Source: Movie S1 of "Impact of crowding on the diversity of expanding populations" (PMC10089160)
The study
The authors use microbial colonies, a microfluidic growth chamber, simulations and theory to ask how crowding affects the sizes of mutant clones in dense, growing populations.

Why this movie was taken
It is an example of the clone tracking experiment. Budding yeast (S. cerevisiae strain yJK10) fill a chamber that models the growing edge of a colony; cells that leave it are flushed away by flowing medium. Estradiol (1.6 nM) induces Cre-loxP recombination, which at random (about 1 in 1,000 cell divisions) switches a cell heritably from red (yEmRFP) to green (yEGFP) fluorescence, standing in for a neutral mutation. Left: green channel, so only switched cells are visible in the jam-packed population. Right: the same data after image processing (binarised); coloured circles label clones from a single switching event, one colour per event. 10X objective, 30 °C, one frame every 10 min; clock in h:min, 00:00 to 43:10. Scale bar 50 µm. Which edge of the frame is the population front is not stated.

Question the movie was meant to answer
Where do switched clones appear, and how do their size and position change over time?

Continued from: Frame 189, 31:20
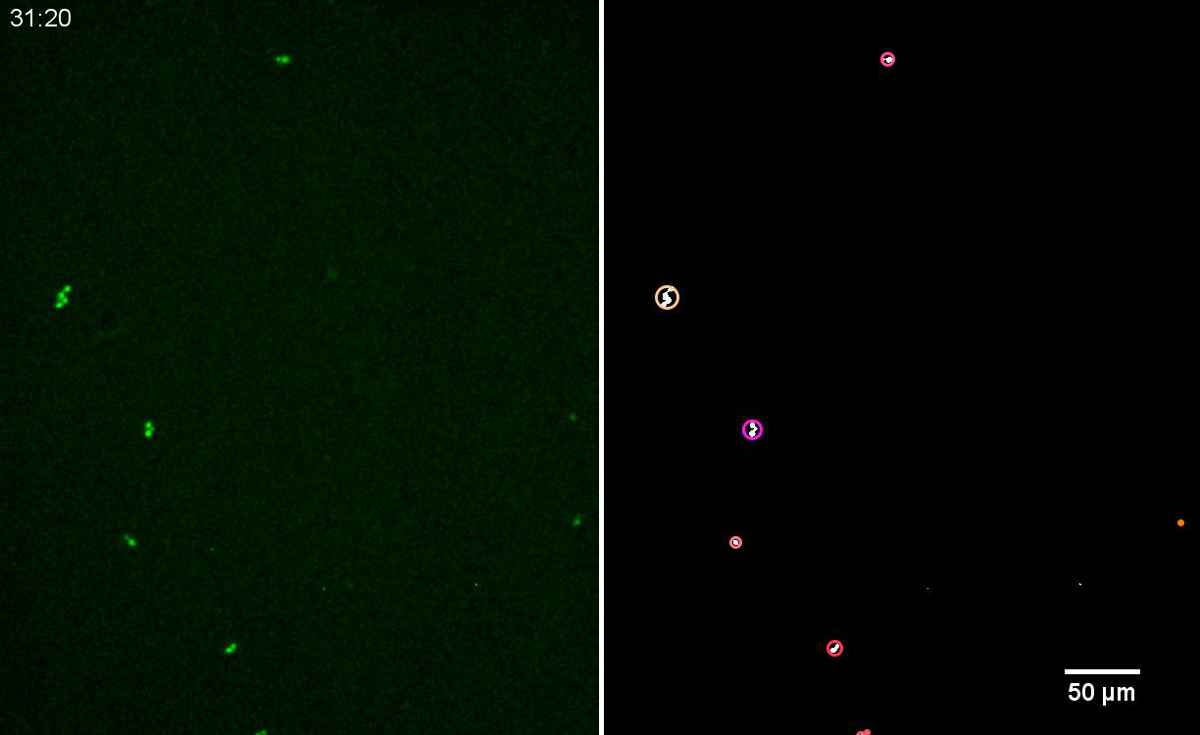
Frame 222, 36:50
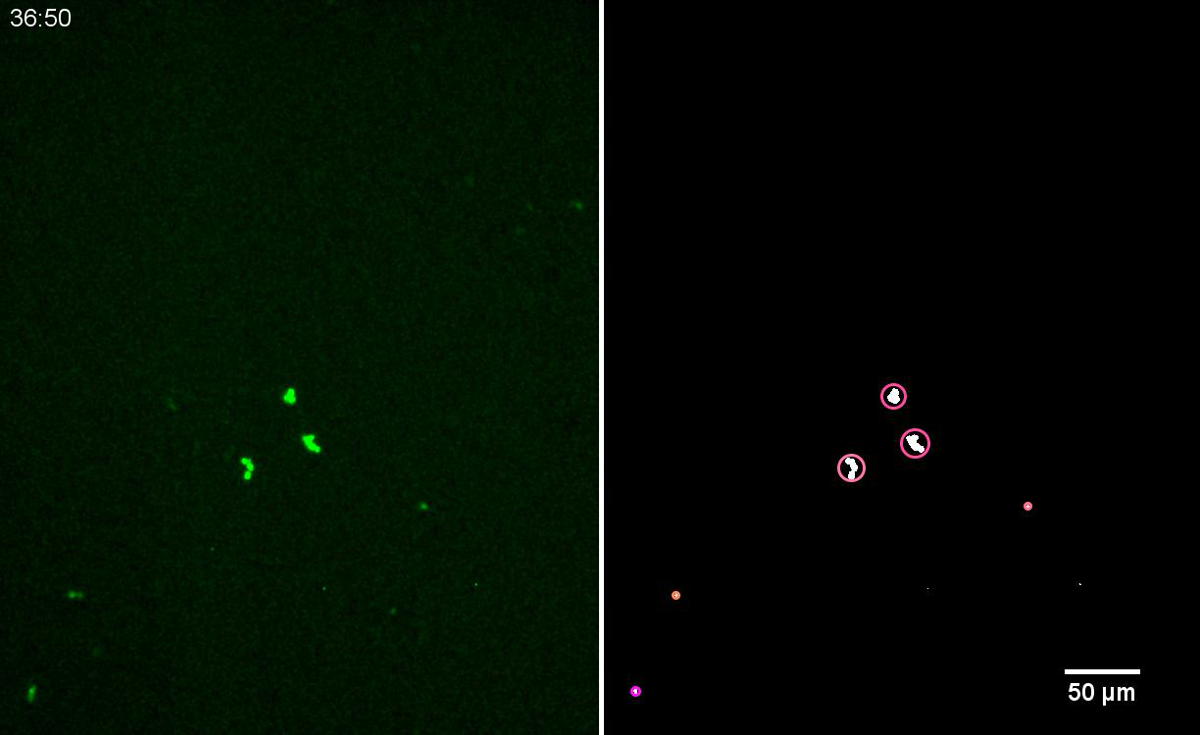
The birthplace rule is holding: the pair near the back has become the largest clone in the chamber. Between 33:10 and 34:00 it separates into two groups, each now a bright cluster of several cells. Their gap opens from about 14 to 35 µm, mostly along the flow, probably as unswitched cells proliferate between them. Descent quickens from about 15 to over 87 µm/h. Both changes fit a doubling time near 2 h, so this clone probably has only about one more doubling before the front takes it.

Beside it, an independently marked clone grows from a faint spot at 33:10 to a bent string of perhaps four cells. The sideways distance between the two clones narrows from about 47 to 36 µm, hinting at weak inflow.

The earlier bent cluster roughly doubled, repeatedly breaking and rejoining, and left by 35:00. Most clones first marked farther downstream still leave with only a few cells. From 35:50, however, two small clones close to the exit slow from about 90–100 to 35–60 µm/h, and one slides sideways, as if the crowd is jammed there. A small dark, immobile patch lies nearby and may be involved. The more downstream clone keeps growing in place, from about 40 to 68 µm², so delay at the exit buys division time just as a start far back does.

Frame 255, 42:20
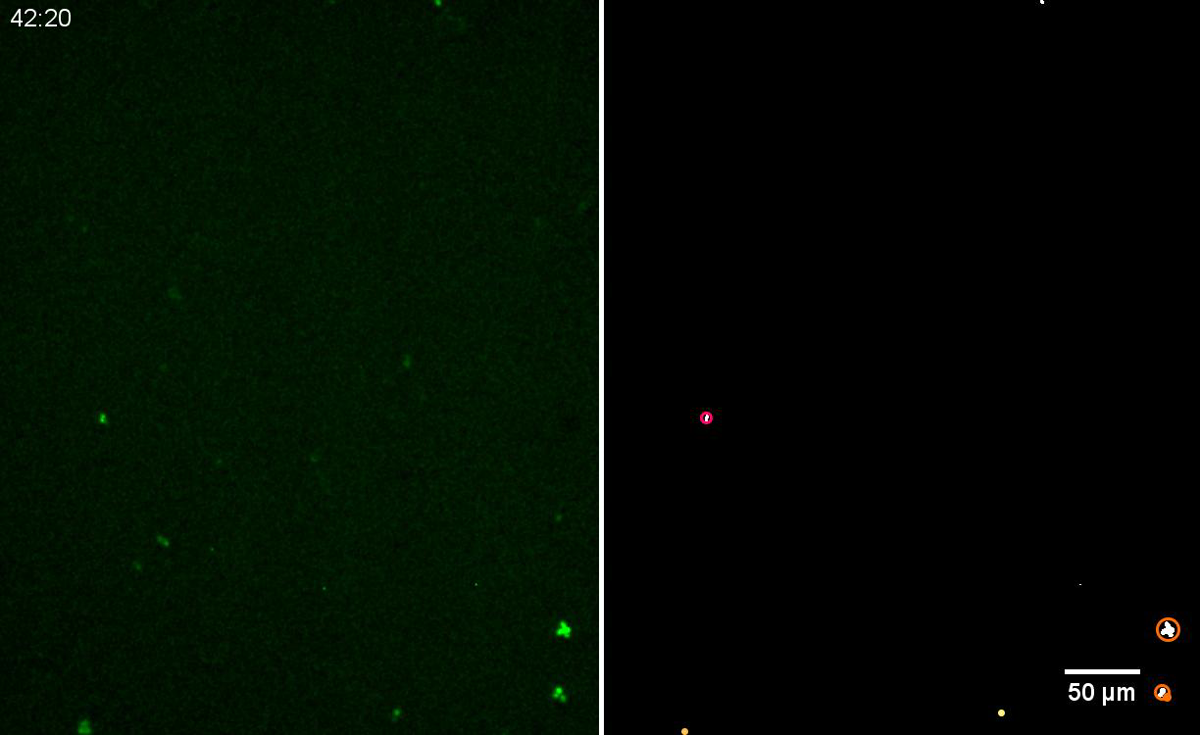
The front has taken the largest clone, which kept dividing almost to the exit: the pair's two clusters descended at about 115–140 µm/h, their gap opened from about 35 to 48 µm, their area rose by about half in the first hour, and they left by 38:40. The two clones jammed near the exit also left, by 37:50, the more downstream one having more than doubled while held up.

The far-side faint spot in the upstream third at 36:50 is now two bright clusters of perhaps three or four cells each. Its area doubled in about 2 h up to 40:30, but its descent slowed instead of quickening, from about 50 to below 20 µm/h around 40:00–40:50. It was then beside a dark, immobile patch present since about 35:00, which probably blocked it. The lower cluster slipped past first and moved off at about 70–80 µm/h, while the upper one stayed behind, so their separation jumped from about 9 to 32 µm by 41:20. Both then accelerated past 100 µm/h, 42 µm apart. The hold-up probably gave this clone extra time to divide, whereas clones marked mid-chamber still exit with a few cells.

A spot at the upper edge has barely moved for about two hours. If it is a cell, it sits in the near-stationary zone and could found another large clone.

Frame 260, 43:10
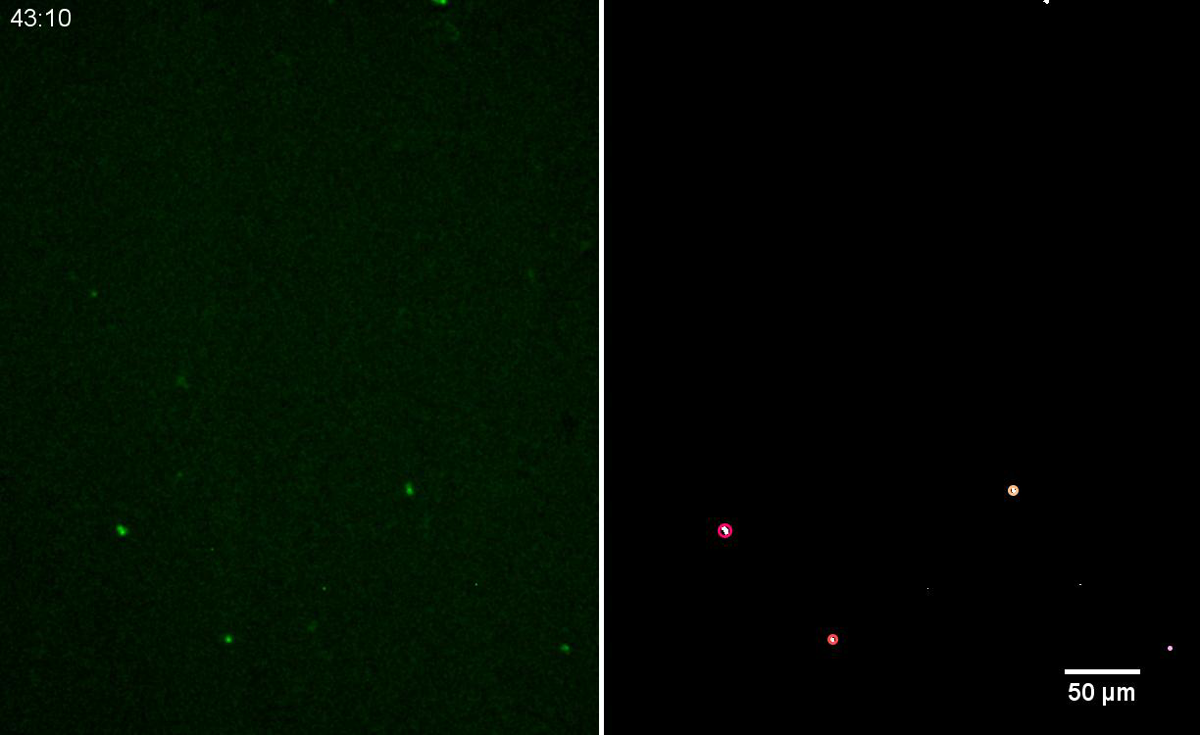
The front has now taken the last large clone in pieces, its lower cluster by 42:40 and its upper one by 43:00. They descended at about 115–130 µm/h and were still growing: the upper cluster's area rose by nearly a fifth in half an hour, about the rate expected for a 2 h doubling time. Its size therefore reflects the time it spent in the chamber, including its delay mid-chamber, rather than growth confined to the back.

Those remaining are single cells or small groups, moving from about 50 µm/h for a faint spot farther back to about 140 µm/h near the exit. Three were already faintly visible at 42:20 and crossed threshold only from 42:50 on, again consistent with slow yEGFP accumulation. Two dim bodies left unmarked; if switched, they are lineages the record misses.

The spot at the upper edge brightens and shifts 2–3 µm, making it more likely a cell or small group edging into view, and the best candidate for the next large clone.

Over the whole movie, switches appear at many depths, but most clones exit with a few cells. Most large ones were founded near the slow-moving back, and the last was also held up on its way. All stretched and fragmented, but kept dividing, as the crowd carried them out.

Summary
Budding yeast pack the chamber, and each division pushes neighbours toward an open front, inferred from the flow to lie at or beyond the lower edge. Cells barely move near the back but descend at about 100–200 µm/h near the exit, as expected if growth throughout the crowd adds up downstream; the gradient suggests a doubling time near 2 h. Switched clones double their own area at a similar rate, about every 2 h. Cre occasionally switches a cell to yEGFP, founding a heritable clone in a crowd almost free of signal at 00:00.

A clone marked near the back at 05:50 became a large cluster by 11:00, broke up and left by about 14:10. A pair near the back grew into two clusters by 16:30, doubled again by about 18:50 while stretching and fragmenting, and left piece by piece by 20:50. Another back-founded clone, seen at 31:20, was the largest by 36:50 and gone by 38:40; a smaller one, held up on the far side around 40:00–41:00, left by 43:00. Most others left with a few cells. The crowd thus repeatedly replaces its visible lineages.

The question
This movie answers partly. Clones are first detected at many depths, and all tracked ones move toward the lower edge, mostly accelerating. Those founded near the slow-moving back have time to become large (11:00, 16:30–20:20, 36:50); those detected mid-chamber or downstream usually leave at one to a few cells (15:00, 25:50, 43:10). Because clones grow at similar rates, residence time rather than faster division probably sets their size. Only close to the exit does stretching clearly outpace growth in area (19:10–19:40).

Detection lags switching, so true birthplaces lie upstream of first circles. Exact cell counts are uncertain at this magnification, only a few large clones appear, and the zone beyond the upper edge is unseen, so the size distribution needs more data.

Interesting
1. Clones fragment while still gaining cells, and from 19:10 to 19:40 one stretched by about 40% with only about 5% more area. Unswitched neighbours probably wedge between relatives. Near that exit the crowd also converges sideways, which explains part of the extra stretching; looser packing may explain the rest. I am confident of the fragmentation, less so of its cause. Imaging yEmRFP together with yEGFP at higher magnification would show the intervening cells.

2. Many cells stay faint for about 40 to 150 min before detection, and some leave unmarked. A new genotype may therefore be expelled before its phenotype appears, as could happen to real mutants. Gradual yEGFP accumulation is likely; slow maturation alone is less so, since a yeast study detected no immature pool for one GFP fusion [PMC5802385]. Not every faint body is a recent switch: one entered at the back at 11:10 and stayed dim for over ten hours. A light-pulsed Cre would time the delay from switching.

3. Flow is uneven and changes. From about 03:00 to 24:00 far-side clones lagged and the crowd drifted toward the pair's side; after about 27:00 the drift mostly reversed and the pair's side lagged. Until 24:00, sideways spreading on the far side made up for its slower descent, so total expansion was similar on both sides away from the exit, which argues against a nutrient difference. Small dark, immobile patches appear in the stream from about 16:20, and a clone nearly stalled beside one at 40:00–40:50. Obstructions may therefore lengthen residence and enlarge clones, though they cannot explain the earliest asymmetry. Brightfield imaging and velocity maps in replicate chambers would test this.

